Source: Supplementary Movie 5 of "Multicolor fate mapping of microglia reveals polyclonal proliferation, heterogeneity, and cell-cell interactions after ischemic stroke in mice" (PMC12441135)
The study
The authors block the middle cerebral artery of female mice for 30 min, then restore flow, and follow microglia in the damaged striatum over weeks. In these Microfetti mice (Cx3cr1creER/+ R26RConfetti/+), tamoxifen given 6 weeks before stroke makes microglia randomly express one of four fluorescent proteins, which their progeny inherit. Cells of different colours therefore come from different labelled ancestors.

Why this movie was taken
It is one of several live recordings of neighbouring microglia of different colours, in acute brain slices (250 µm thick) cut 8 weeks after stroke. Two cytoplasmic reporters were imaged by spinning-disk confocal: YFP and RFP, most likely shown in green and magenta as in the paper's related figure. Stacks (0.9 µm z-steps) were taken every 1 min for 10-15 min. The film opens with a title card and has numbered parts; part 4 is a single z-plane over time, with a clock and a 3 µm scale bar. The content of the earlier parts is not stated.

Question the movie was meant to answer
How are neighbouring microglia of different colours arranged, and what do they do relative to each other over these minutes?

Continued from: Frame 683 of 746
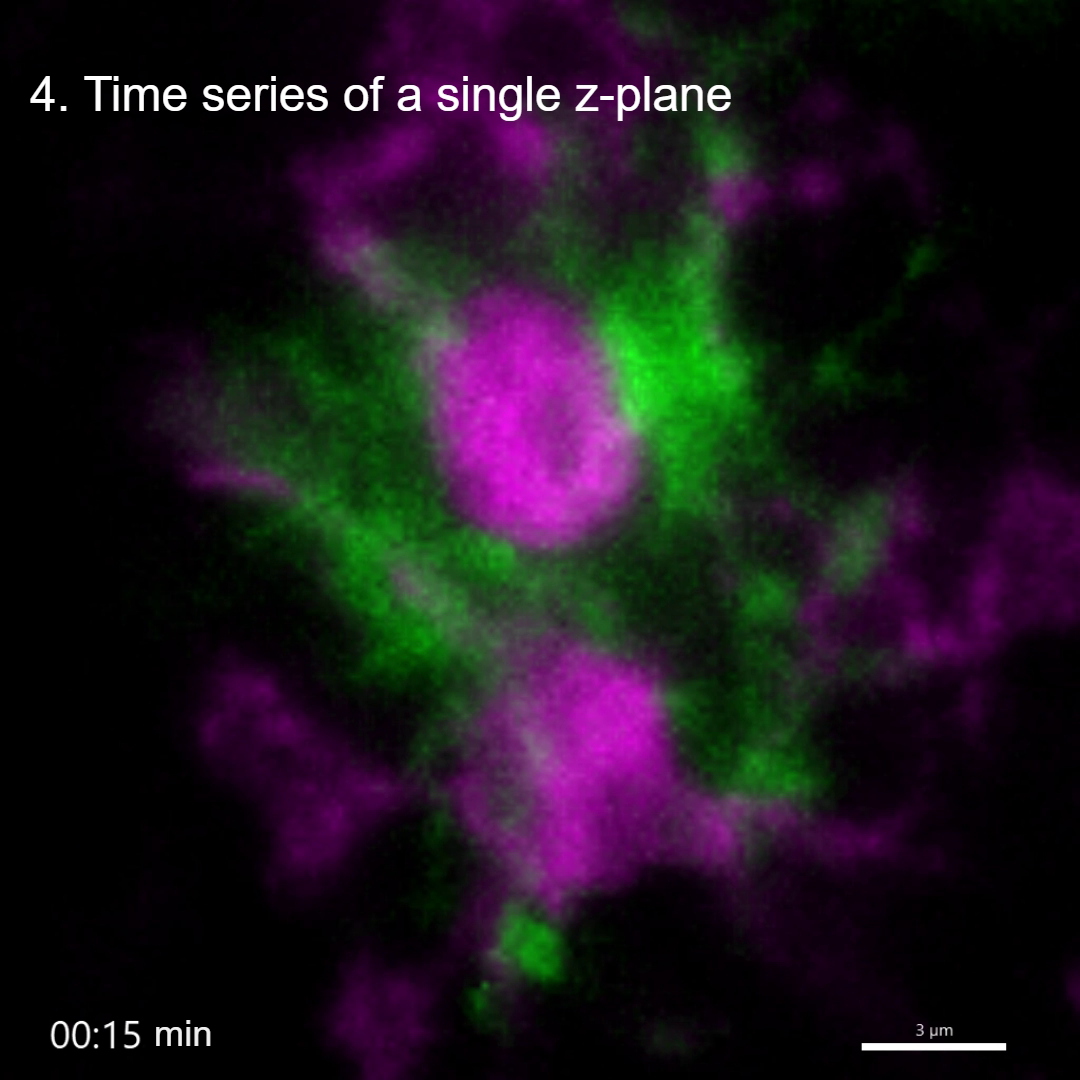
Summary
Microglia normally keep separate territories: their somata stay put while actin-driven processes probe the surroundings. Eight weeks after stroke, these YFP and RFP cells, which come from different labelled ancestors, lie crowded together and partly interlocked. In the single plane, one YFP cell already borders an oval RFP body, probably a soma, on both flanks and at its base at 0 min, and still does at 15 min. The oval barely changes; its slight early narrowing fits a focus shift of a few tenths of a micrometre, after which it stays level. Around it, the YFP lobe at one end thins into strands over the first 8 min and a second RFP body narrows. Fine processes remodel more: a column from the second RFP body bridges to the oval at 6-7 min and thins by 9 min, and a process at the oval's shoulder shortens, reappears at 7 min and lengthens again at 14-15 min. Depth views at 15 min show the YFP soma as a crescent cupping the oval, with folded, incomplete cytoplasm around the rest. Nearby somata hardly move. I saw no separation, engulfment to completion or clear fusion.

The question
The movie answers partly. Neighbouring microglia of different lineages can lie nested, with YFP cytoplasm fitted around an RFP body, and they stay joined for 15 min while their edges and processes remodel. The depth series (frames 279-437) and the enlarged plane (475-523) show the arrangement; the single-plane series (533-683) shows its persistence, with the projected series (123-273) as support. Not every close neighbour nests: the elongated RFP cell and the compact YFP cell meet only through thin processes, a YFP one that holds its place and an RFP arm that comes and goes. The film cannot show how the contact formed, what it does, whether slicing affected it (in other acute-slice work cutting itself makes microglia retract processes and shift their somata over hours [PMC11208608]), how common it is, or whether the oval is fully separate from the long RFP soma beyond it.

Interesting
1. The somata hold together while nearby processes change within minutes. Adhesion may anchor the pair while actin drives the edges; this is moderately likely, since the oval stays level while its surroundings change. Image for hours with a membrane marker and a fixed tissue landmark, then perturb actin or candidate adhesion molecules.

2. One YFP cell embraces two RFP bodies, and the second has mixed signal on one side. A thin RFP strand joins the two bodies in shallow planes at 15 min, and the link in projection waxes and wanes, which favours two partners touching through processes over one lobed cell; confidence is moderate to low because both carry the same reporter. Overlap is the simplest source of the mixing, with limited uptake of YFP material less likely. Nuclear staining and correlative electron microscopy would count the cells and trace membranes; lysosome markers would test uptake.

3. The deepest YFP ring surrounds a dark space about 3 µm wide (frame 351). It was shown only in one 15-min stack, so its persistence is unknown, and its identity is uncertain: a vacuole, or part of an unlabelled cell also being wrapped. Staining for nuclei, IBA1, neurons and vessels, plus a lysosome dye, would distinguish these.

